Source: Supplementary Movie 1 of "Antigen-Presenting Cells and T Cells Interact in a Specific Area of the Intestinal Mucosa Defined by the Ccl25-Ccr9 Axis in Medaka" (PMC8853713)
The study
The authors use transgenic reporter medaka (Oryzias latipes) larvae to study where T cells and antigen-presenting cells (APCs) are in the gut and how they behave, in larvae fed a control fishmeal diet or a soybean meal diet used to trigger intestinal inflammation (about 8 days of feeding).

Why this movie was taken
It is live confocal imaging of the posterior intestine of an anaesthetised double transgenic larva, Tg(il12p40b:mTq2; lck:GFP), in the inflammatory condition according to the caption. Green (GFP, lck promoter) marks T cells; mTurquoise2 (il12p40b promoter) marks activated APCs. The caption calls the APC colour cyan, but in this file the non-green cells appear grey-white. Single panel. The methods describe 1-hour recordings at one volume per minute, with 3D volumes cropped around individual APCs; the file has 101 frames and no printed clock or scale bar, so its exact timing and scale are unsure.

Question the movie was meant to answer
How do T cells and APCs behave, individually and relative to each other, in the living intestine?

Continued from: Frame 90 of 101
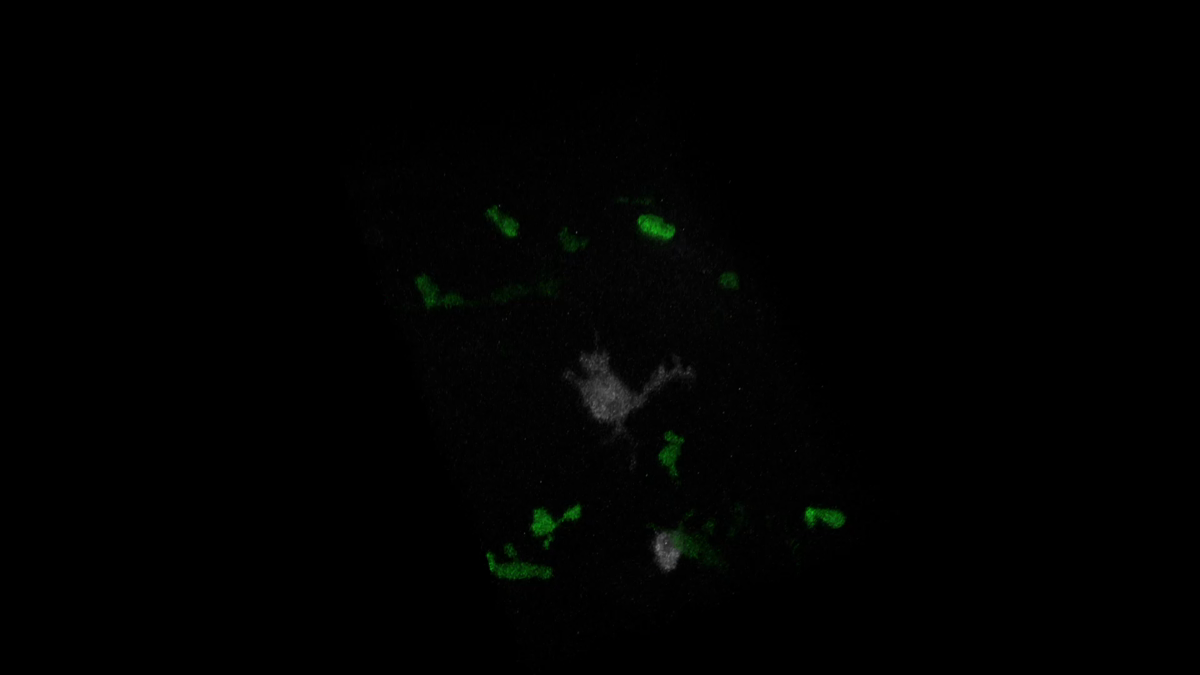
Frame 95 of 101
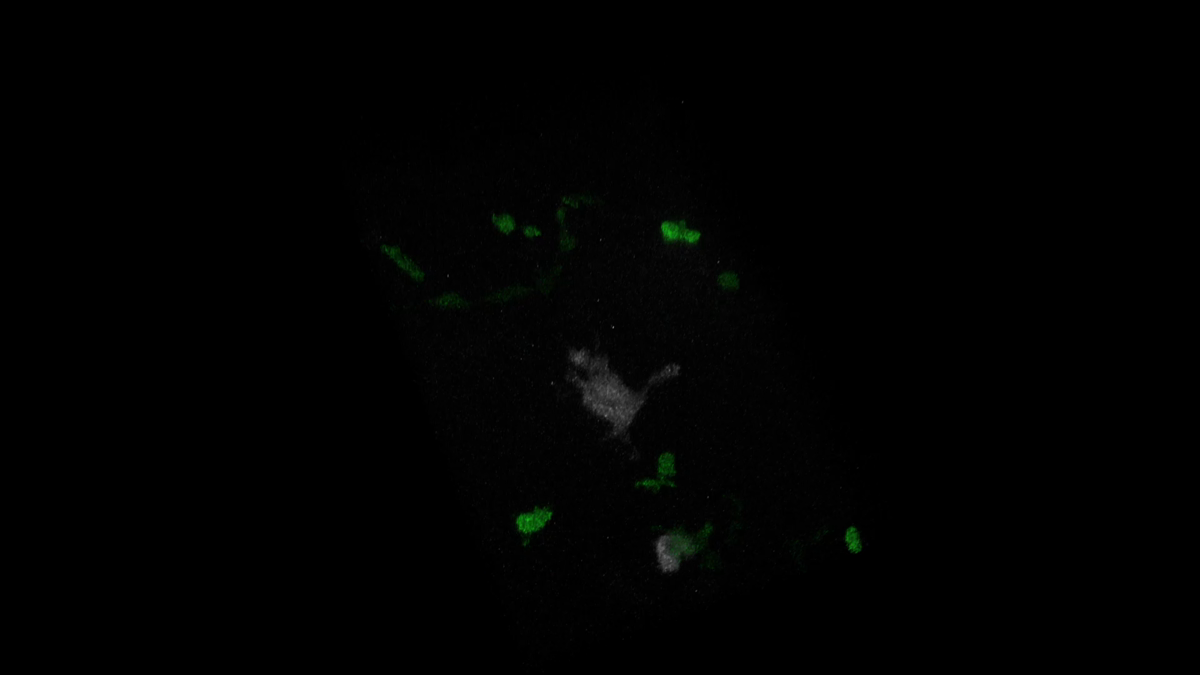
The formerly hooked T cell gives up its new front along the APC's flank, so this approach also ends without a visible contact. Its fork is gone by frame 91. A dim side process then points toward the APC's thin lower thread at frames 92-93 without clear overlap, before the cell backs off slightly and spreads a sideways foot from its far end. The APC gathers the finger-like branches facing this cell into one blunt tip and shortens the stalk, while its body broadens and a lobe swells at the opposite end. Such mutual withdrawal favours repeated probing over sustained guidance.

The broad T cell draws back over the reporter cell, which looks crescent-shaped around it by frame 95. The reporter cell may be moulding itself around its partner, though overlap could mimic this.

One crawling T cell leaves the volume by frame 95, another draws in its bulb-tipped process, and one near the edge separates from a dim neighbour, confirming two cells.

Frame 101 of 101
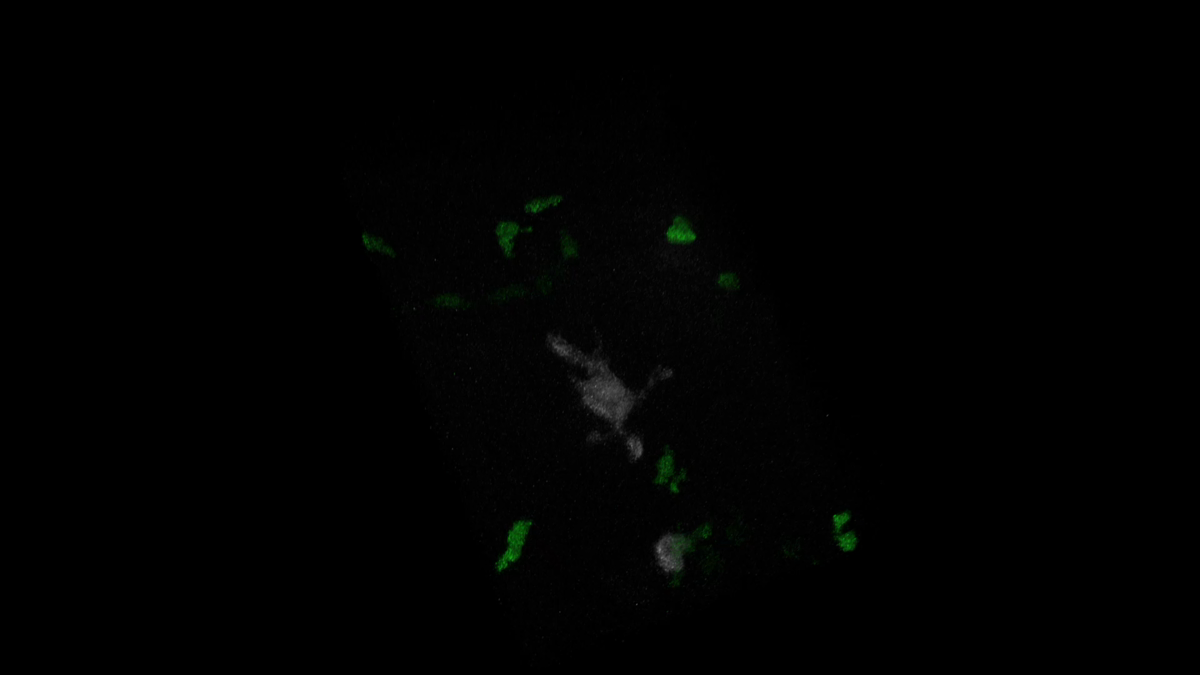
The anchored APC sends one more probe toward the formerly hooked T cell, and the recording ends before any clear contact. The APC's faint lower thread swells into a bulb by frame 97, then lengthens beside the T cell. This is probably cytoplasm moving into an existing dendrite, because the flank stalk thins while the lobe at the opposite end becomes a thick process by frame 99. The T cell first stretches its sideways foot farther beneath the bulb, then withdraws it by frame 99, grows a small forked rear process and narrows toward the bulb, but a gap remains.

The broad T cell still overlaps the stalled reporter cell, with dim T-cell signal along its outer side and a dim lobe at its rear. This remains the longest association, though it may be shared by two T cells and is still not a proven synapse. The isolated T cell, in view since it entered at the far edge around frame 22, opens three protrusions by frame 97, then collapses them into one axis and stretches away from the APC without ever visibly touching it.

Overall, the movie shows a nearly fixed APC with mobile dendrites, mostly brief T-cell encounters and one lasting, shifting association. Without control-diet footage, it cannot show whether inflammation causes this behaviour.

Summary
APCs and T cells share this inflamed mucosa but search it differently. The il12p40b-reporter APC keeps its body almost fixed, shifting by less than half its width, and samples space by growing and withdrawing dendrites. Its long arm extends by frame 25, has collapsed into short processes by frame 45 as the body widens, and is replaced by other processes through frame 101. Most lck-reporter T cells crawl by repeatedly choosing, splitting and abandoning fronts, although a few barely move. Motile T cells meet the anchored APC briefly: one lies at the body-arm junction at frames 9-12 and, probably the same cell, follows the stalk until about 16; another stays on the retreating arm at about 27-33; the formerly hooked T cell meets a dendrite tip only at 82-84. A newcomer that enters around frame 22 wanders nearby to the end, comes closest at 50-52 and never visibly touches. A second, compact reporter cell migrates in around frames 11-25, then stalls beside clustered T cells. One broad T cell stays with it from about frame 22, stands off narrowly at 60-62, then shifts from front to flank, where a dim T cell joins from 68. At one volume per minute, the stated rate, that would exceed an hour, but the timing is unsure.

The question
The movie answers this partly. It clearly shows individual behaviour: an anchored APC with mobile dendrites (frames 1-101), a migrating reporter cell that stalls (11-35), and T cells that are mostly motile, with a stationary minority. Relative behaviour is less certain. Most T cells pass or probe without lasting arrest (9-16, 27-33, 50-59, 82-86), while one association persists and keeps shifting (22-101, with a narrow gap at 60-62). Projection cannot prove membrane contact, and repeated approaches do not prove attraction. The movie shows no antigen uptake, calcium signal or synapse marker, so whether any encounter activates a T cell is unknown. One volume without control-diet footage cannot show an effect of inflammation.

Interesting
1. The compact reporter cell stops migrating when it meets T cells and looks crescent-shaped around one near the end (22-101). This could be a mobile immune contact (a kinapse) or obstruction by the cluster. Human T cells in culture can keep durable contact without a stable synapse (PMC5775504), so shifting does not argue against signalling. I am moderately confident the association is real, less sure that one T cell holds it throughout, and unsure of its function. Unprojected stacks with membrane markers and T-cell calcium imaging would test it.

2. Dim T cells near the far dendrites stay put after the APC arm withdraws (45-101), so continuing contact with that arm does not hold them. One had the arm's tip against it at about 21-28 and did not move when the tip left. They may be resident or epithelium-confined. I am confident they are still, but not of the cause. Epithelial and basement-membrane markers plus photoconversion would help.

3. The anchored APC often swells one process as another thins: the lower bulb is lost as lobes grow at the other end (70-80), and the flank stalk shrinks as the lower and far processes fill (90-101). This suggests that a limited pool of cytoplasm and membrane is shared among dendrites. I am moderately confident of the exchange and less sure of its cause, since processes may leave the volume and the APC signal in view dims by about 40% by frame 85. Whole-cell 3D volume measurements, an APC-expressed actin reporter and Arp2/3 inhibition could test this.

